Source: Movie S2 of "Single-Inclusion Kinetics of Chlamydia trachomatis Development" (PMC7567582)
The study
The authors combine mathematical models with live-cell imaging of fluorescent promoter reporters to ask what controls the change of Chlamydia trachomatis from the replicating form (RB) to the infectious form (EB) inside the inclusion, the vacuole it occupies in a host cell.

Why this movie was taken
To follow well-separated single inclusions through late infection. Cos-7 cells (probably with cycloheximide) carry C. trachomatis L2 with two reporters: euo promoter-Clover (green, used as RB reporter) and hctB promoter-mKate2 (red, used as EB reporter). Left: merged green and red images, 20x objective, no scale bar; magenta circles presumably mark inclusions tracked with TrackMate. Right: fluorescence per inclusion against hours, euo above, hctB below; presumably one line per inclusion. Images were taken every 30 min from 10 h after infection, for 55 h. The file looks like a screen recording with player controls; the panels are separate clips of different length and may not be exactly in step.

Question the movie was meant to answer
How does the signal from each promoter change over time in individual inclusions, and does this differ between inclusions?

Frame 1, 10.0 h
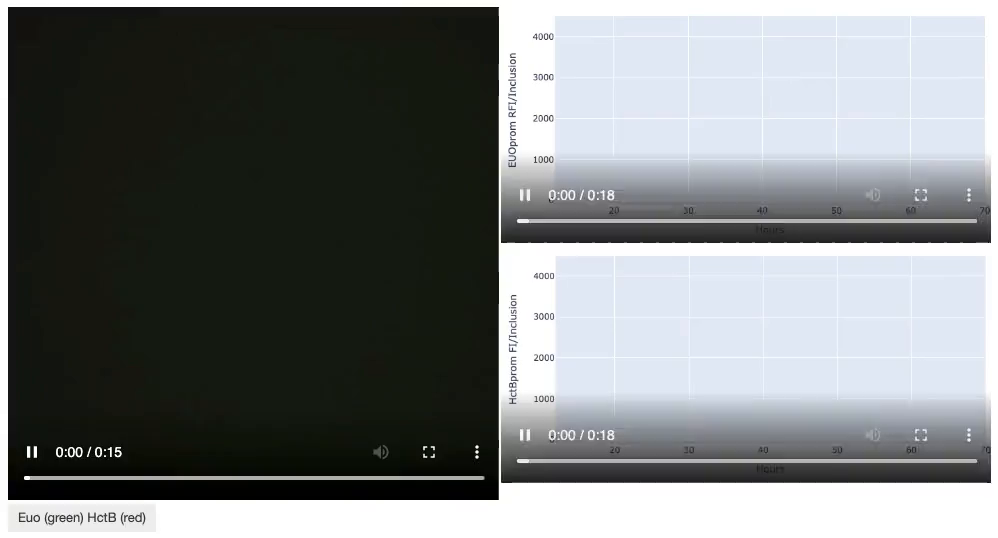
Chlamydia trachomatis lives here inside Cos-7 cells, each bacterial colony enclosed in a vacuole, the inclusion, which shelters it while it draws nutrients from the host. From other work, an infectious EB enters, loosens its compacted chromosome over several hours and becomes an RB, which divides repeatedly. Later, some of the progeny convert to EBs, which stop dividing and recondense their DNA. The histone-like protein HctB is made during this last step, although condensation still occurs when it is knocked down [PMC13317200]. The euo promoter is active early and in RBs, so Clover reports the replicating population; the hctB promoter fires late in EB formation, so mKate2 reports conversion. Clover is stable enough to persist into EBs [PMC10134819], and mKate2 probably is too, so each inclusion's signal should reflect accumulated product and bacterial number as well as current promoter activity. Following single inclusions tests whether each keeps a similar schedule, which a population average would blur.

At 10 h neither reporter rises visibly above background: no inclusion can be picked out. The plotted time axes begin only at about 12 h, so the empty plots say nothing about either promoter. The bacteria are probably present as one or a few young RBs per inclusion, too few and too dim to detect at 20x. The darkness therefore does not show that euo is silent; for hctB, it fits conversion not having begun.

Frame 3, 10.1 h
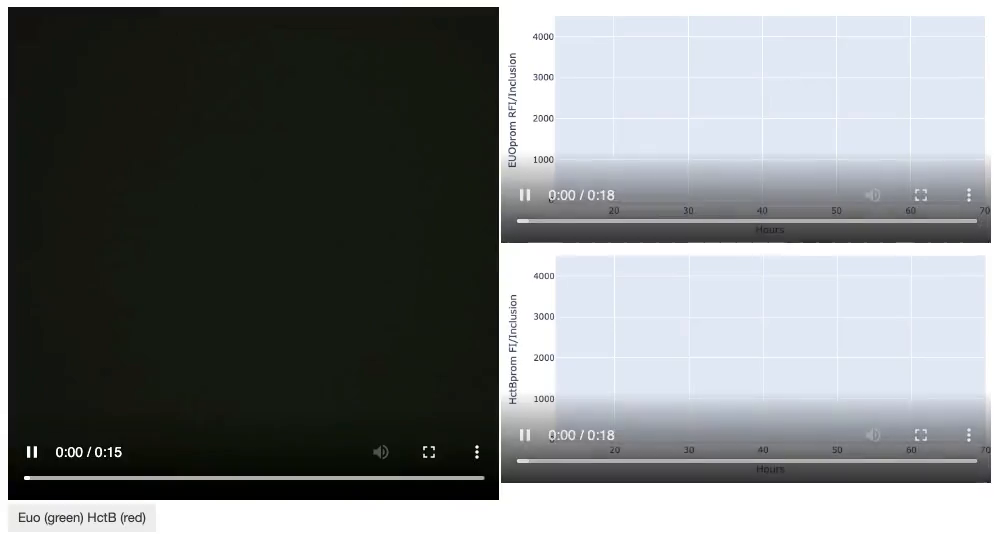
The inclusions show no detectable change: neither Clover nor mKate2 rises above background, and no trace has emerged in the visible part of either plot. That is expected, because the interval of about 0.1 h is shorter than the 30 min between images, so this is probably still the same time point. It is also short for the bacteria: in other work, RBs of this strain take roughly two hours to double, so even steadily growing inclusions would gain only a few percent in number. Newly made Clover must also fold and mature before it fluoresces, which delays any visible sign of euo promoter activity. The continued darkness therefore says nothing new about whether RBs are dividing, and it remains compatible with EB formation not yet having started.

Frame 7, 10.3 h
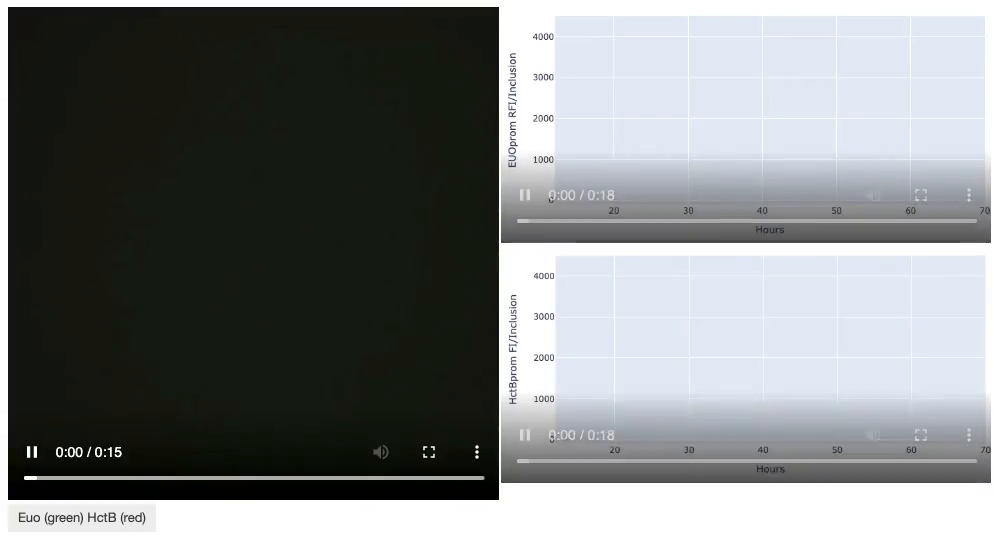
The inclusions again show no detectable change: neither Clover nor mKate2 rises above background in the host cells, and about 0.2 h is still less than one imaging interval, so the bacteria have probably not been sampled again. The RBs may well be growing and dividing inside their vacuoles, but these frames cannot show it.

With the plots not yet reporting, only the dark microscopy field bears on reporter level, and it sets just an upper limit, that each inclusion still holds too little fluorescent protein to detect at this display setting.

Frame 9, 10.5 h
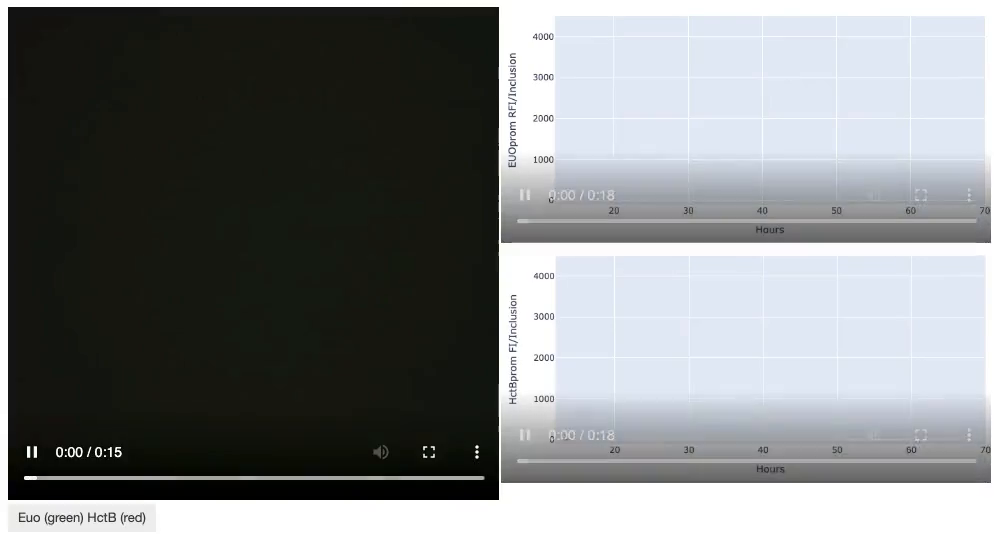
The inclusions still show no detectable change in the microscopy: no spot of Clover or mKate2 stands out from the host-cell background. A full 30 min imaging interval has now passed, and the diffuse background has changed in level, so the bacteria have probably been sampled a second time. A very faint dark mark may lie along zero at the start of the hctB plot, but the player controls still cover it.

If RBs are already dividing at the roughly two-hour pace known from other work, half an hour would add only about a fifth to their number. An inclusion holding one or a few bacteria would therefore remain below the detection limit even with the euo promoter active. The continued darkness cannot separate slow from normal early growth. It only shows that reporter has not accumulated abruptly in any inclusion, which fits a signal that probably builds up gradually as the bacteria multiply.

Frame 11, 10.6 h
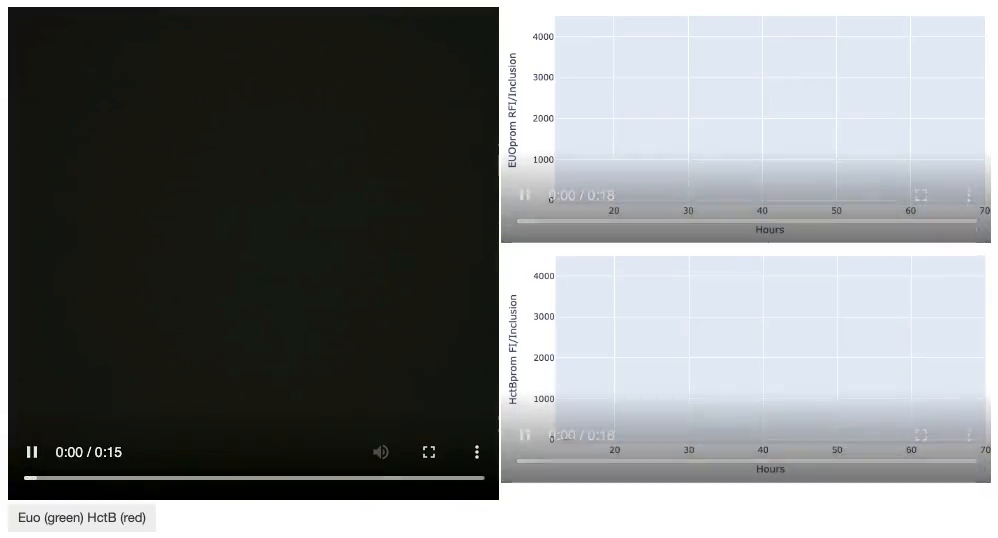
The inclusions still give no detectable Clover or mKate2 signal, so whatever the RBs are doing inside them remains below the detection limit. About 0.1 h is too short for meaningful growth, and probably no new image was taken.

One possible addition is in the hctB plot, where a short dark mark lies along zero at roughly 13 to 14.5 h, partly hidden by the fading player controls. If it is the start of the inclusion traces, mKate2 is at baseline in the tracked inclusions, as expected if the bacteria have not yet begun late EB gene expression. It would also mean that the plot runs a few hours ahead of the labelled time. No comparable mark is clear for euo, so the two promoters cannot yet be compared.

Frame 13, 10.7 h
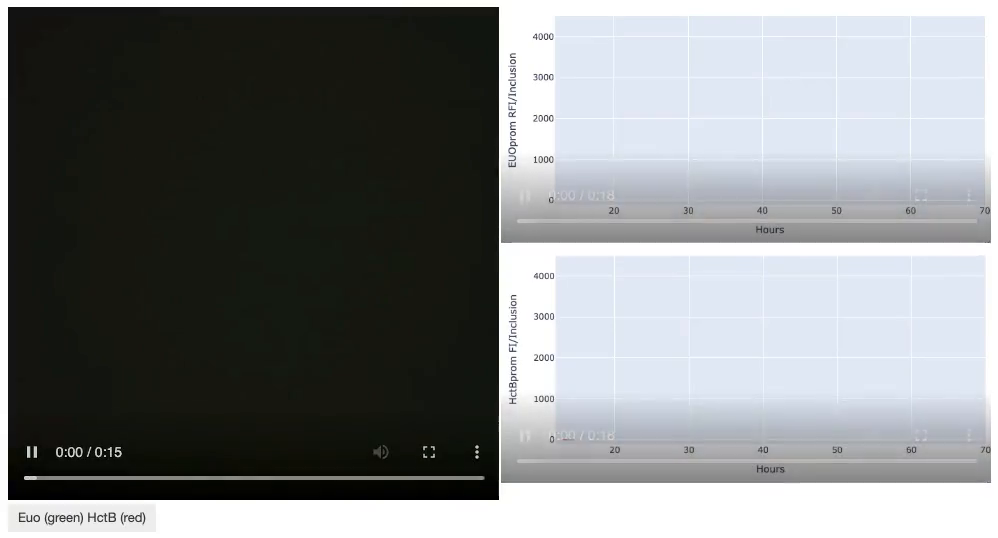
The inclusions show no detectable change: neither Clover nor mKate2 stands out from the host-cell background, and the only difference over this interval is that the player controls fade further from the plots. Any RBs inside would have grown by only a few percent in 0.1 h, so the steady darkness adds nothing about their division rate.

The short mark along zero in the hctB plot stays in place as the controls fade, which slightly favours its being the start of the inclusion traces. If so, the tracked inclusions still hold mKate2 at baseline, in line with few or no bacteria having reached late EB formation. The mark has not clearly lengthened or risen, and no matching euo trace can be made out, so it is still too early to compare the promoters or one inclusion with another.

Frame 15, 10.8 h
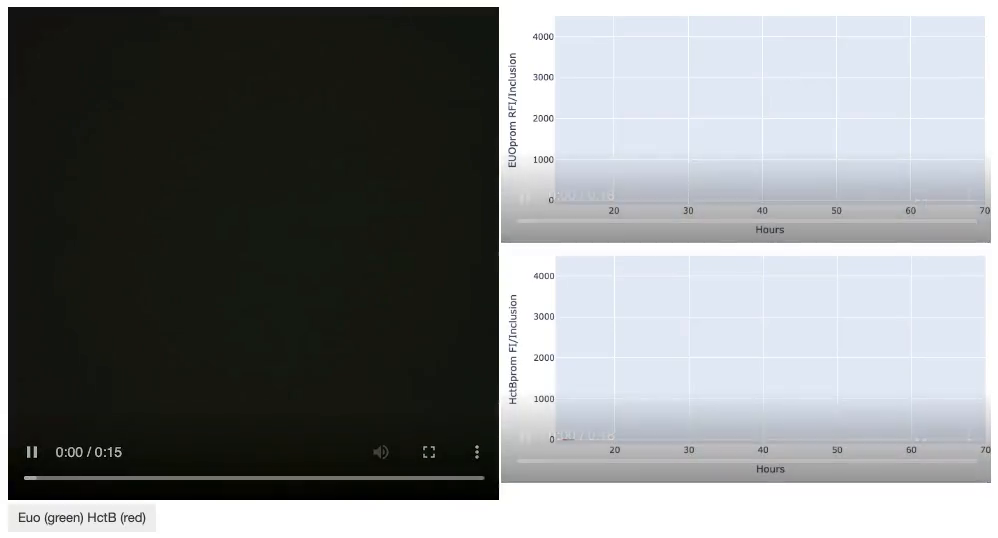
The inclusions again show no detectable change: no Clover or mKate2 stands out from the dark host cells, and only the player controls fade a little further. By the labelled time this is still short of a third image, and RBs dividing about every two hours would gain only a few percent, so no visible step is expected.

The short mark at zero in the hctB plot persists without clearly rising or lengthening, which still fits mKate2 at baseline in the tracked inclusions. That is a weak limit, however: the axis runs above 4000 units, so the first product from a few converting bacteria would be lost in the thickness of a line at zero. The flat mark therefore cannot show that the hctB promoter is fully off, and without a clear euo trace RB growth remains unmeasured.

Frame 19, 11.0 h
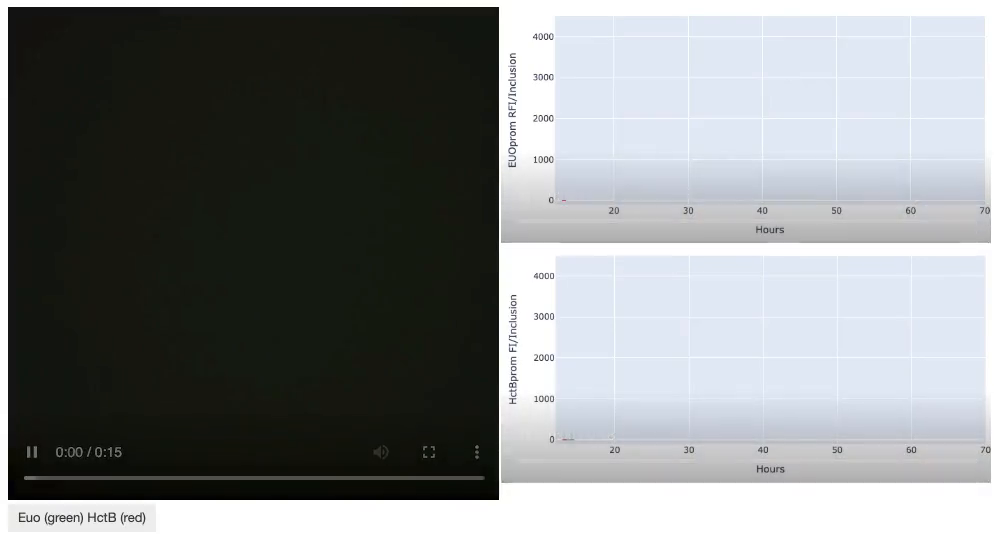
The tracked inclusions now appear in both plots, and both reporters sit at baseline: a short mark has emerged along zero at about 13 h for euo, alongside the hctB mark, now clearer at about 13 to 14 h. The hctB mark is therefore more likely to be real data, although the euo mark may simply have been uncovered as the controls faded. Its shorter length probably means that the plots are out of step, not that the promoters differ.

A flat Clover baseline does not mean the euo promoter is silent. From other work, euo is switched on within the first hours of infection, so the few RBs present are probably already making Clover, but too little in total to register on a scale above 4000 units. In the microscopy field, the faint central glow is diffuse with no inclusion-sized spots, so it is better read as background than as bacterial signal.

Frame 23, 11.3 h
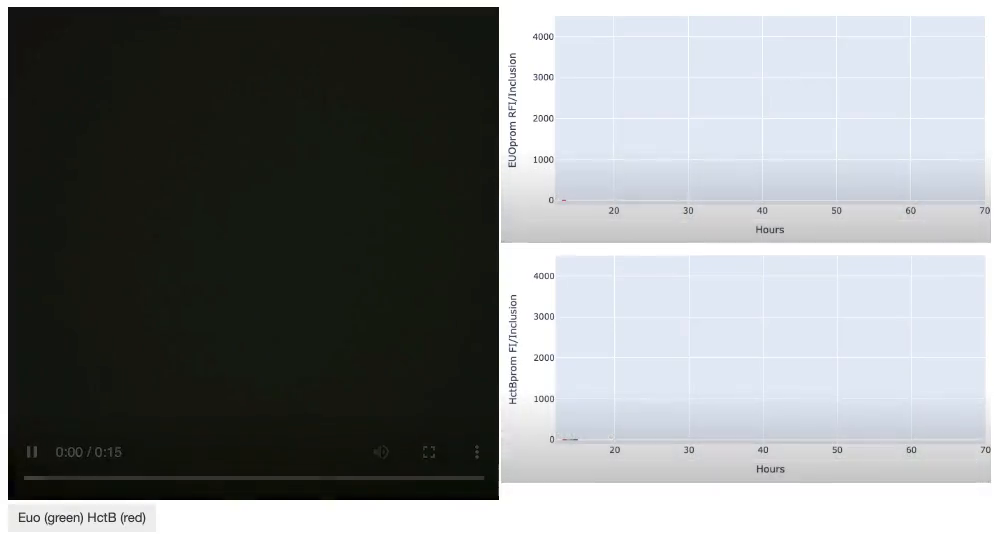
The tracked inclusions hold mKate2 at baseline for another reading: the hctB trace has lengthened by roughly half an hour, to about 15 h, and has stayed flat along zero. This growth is the best evidence so far that the mark is real data, drawn one time point at a time. It also suggests that bulk conversion to EBs has not begun in these inclusions, although on this scale a few early converters would be missed.

The euo trace still ends near 13.5 h, so the difference in length comes from clips running out of step and says nothing about the promoters. RBs are probably dividing in this period, which in other work precedes hctB expression, but Clover shows no rise and no inclusion stands out in the dark host cells. Their growth therefore remains inferred, and differences between inclusions cannot be resolved while the traces overlap at zero.

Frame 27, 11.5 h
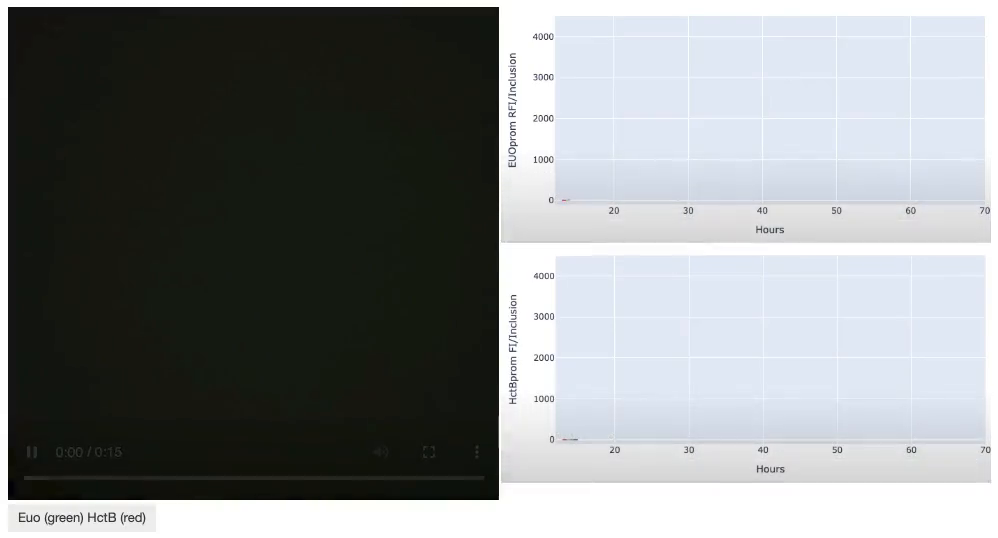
The tracked inclusions hold Clover at baseline for one more reading: the euo trace has lengthened by about half an hour, to roughly 14 h, and stays flat along zero. Because it has now grown as the hctB trace did earlier, it is probably real data and not just a mark uncovered by the fading controls. The hctB trace still ends near 15 h, also at zero, and no inclusion stands out in the dark host cells.

A flat step is what a small RB population should give. At the roughly two-hour doubling known from other work, half an hour adds about a fifth to a very small signal, which would be lost within the thickness of the line. The trace therefore rules out a large, abrupt burst of Clover, but not steady RB division with an active euo promoter. It is still too early to tell inclusions apart.

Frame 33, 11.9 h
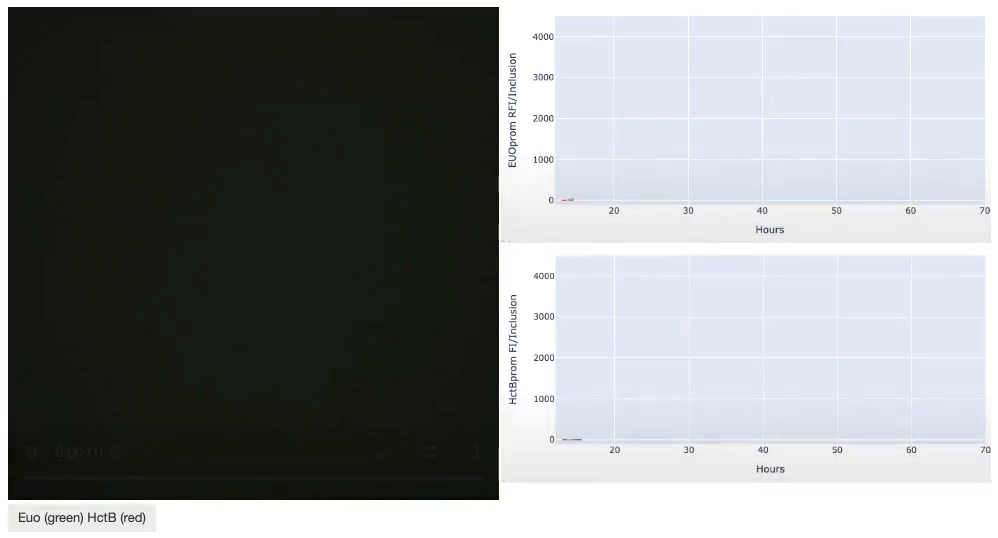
The tracked inclusions hold both reporters at baseline for about one more reading each: the euo trace now reaches roughly 14.5 h and the hctB trace roughly 15.5 h. The newest end of the euo trace may sit a hair above zero, but the offset is no larger than the line's thickness, so it cannot yet be called a rise in Clover.

For hctB, the flat stretch now spans about two and a half hours, slightly more than one RB doubling as known from other work. The inclusions have therefore probably had time for a round of division without accumulating measurable mKate2, as expected if early growth mainly produces more RBs before conversion begins. The division itself is not seen, because no inclusion stands out in the host cells, and a few early converters could still go undetected. The overlapping traces still hide any differences between inclusions.

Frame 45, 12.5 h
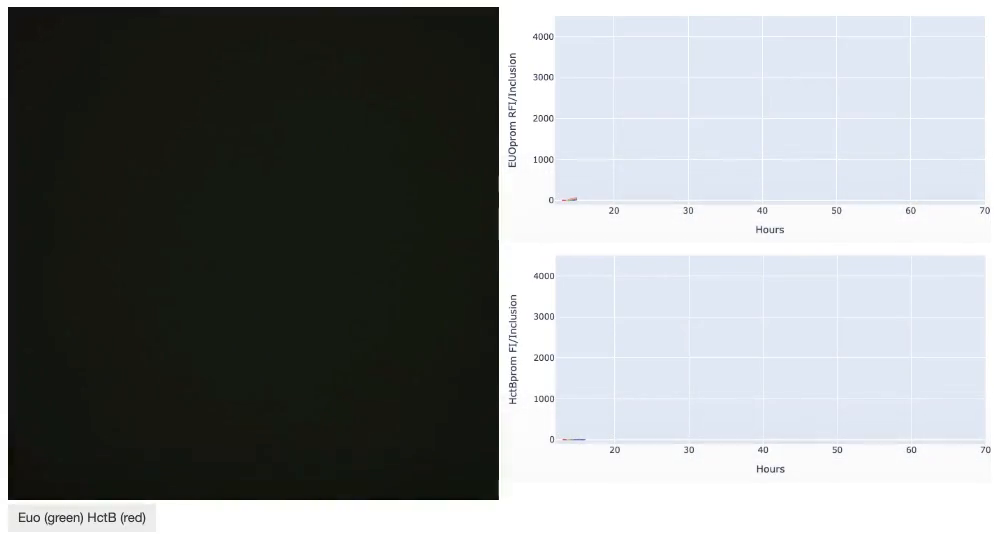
The tracked inclusions have probably begun to accumulate measurable Clover, as expected if RBs with an active euo promoter are multiplying. The euo trace now reaches about 15 h, and its upper edge has lifted to perhaps 50 to 70 units while its lower edge stays near zero. The slight offset noted at 11.9 h was therefore probably the start of this rise.

The hctB trace has meanwhile lengthened to about 16 h and is still flat at zero. Clover is thus rising at plotted times when mKate2 is not, which fits RB growth preceding late EB gene expression, although the two reporters may differ in brightness and maturation time.

The widening of the euo trace suggests that some inclusions are ahead of others. They may have started with an earlier RB or grown faster, but the spread is only a few line widths and measurement noise could contribute. In the dark field, two or three faint Clover points now just exceed the background variation, probably the most advanced inclusions, although they are too dim to see without raising the contrast. Division itself remains inferred.

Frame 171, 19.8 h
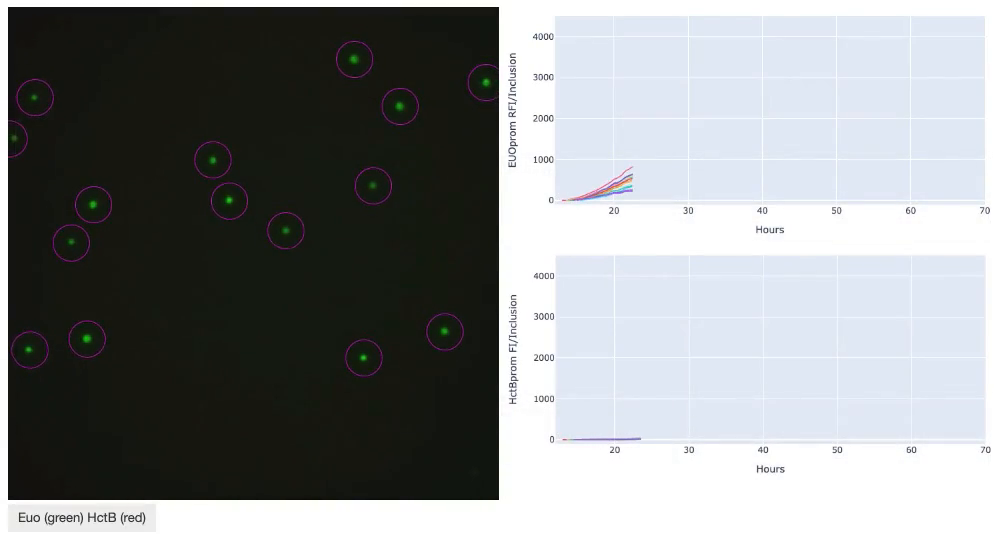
The RBs are now multiplying in every tracked inclusion, and Clover builds up with them. Most inclusions emerge from the dark one after another between about 12.5 and 16 h, until some fifteen compact spots each brighten in nearly the same place. This supports the rise called at 12.5 h and shows that the early spread was largely real.

By about 22.5 h on the plot, euo traces run from roughly 230 to 850 units. With a doubling time near two hours, that gap is less than two doublings, so a few hours' difference in EB-to-RB conversion could explain it, as could differing growth rates. Inclusions detected late generally remain dimmer, which fits a delay. The top trace roughly doubled between 17.5 and 20 h, then rose by about two thirds by 22.5 h; division or promoter activity per RB may be slowing.

The mKate2 traces stay near zero to about 23.5 h, with at most a slight lift at the end, so RBs expand well before bulk EB formation is detectable.

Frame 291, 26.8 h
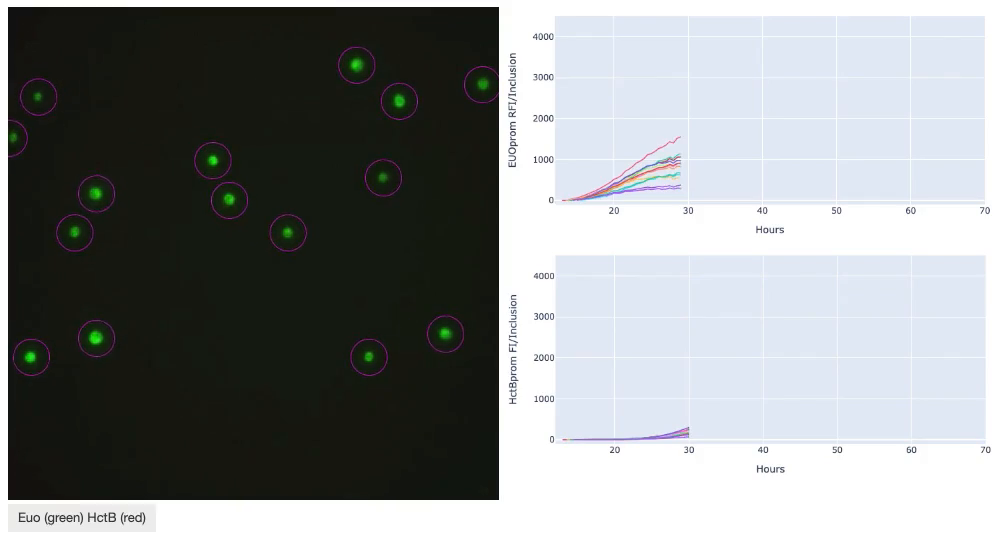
The inclusions are moving from mainly RB expansion into EB production. The mKate2 traces leave baseline together at about 24 to 25 h on the plot and climb increasingly steeply to roughly 60 to 290 units by 30 h. The first converters probably committed some hours earlier: in other work, the hctA promoter, which marks the intermediate form, comes on about 4 h before hctB [PMC10134819]. mKate2 is still too weak to show in the merged image.

Clover accumulation slows meanwhile: the top trace nearly doubles to about 1550 units in 6.5 h, most others bend toward 600 to 1100, and the lowest nearly level off at 300 to 400. Conversion probably diverts progeny from the dividing RB pool, though lower promoter activity or slower division could also contribute. The inclusions still enlarge, their diameter growing by almost half since 19.8 h, as the bacteria fill a growing vacuole.

The dimmest inclusions bend first: the lowest trace had nine tenths of its present Clover by 25 h, when the top one had under three quarters. They are therefore not simply late copies of the brighter ones, and probably stop expanding their RB pool earlier or at a smaller size.

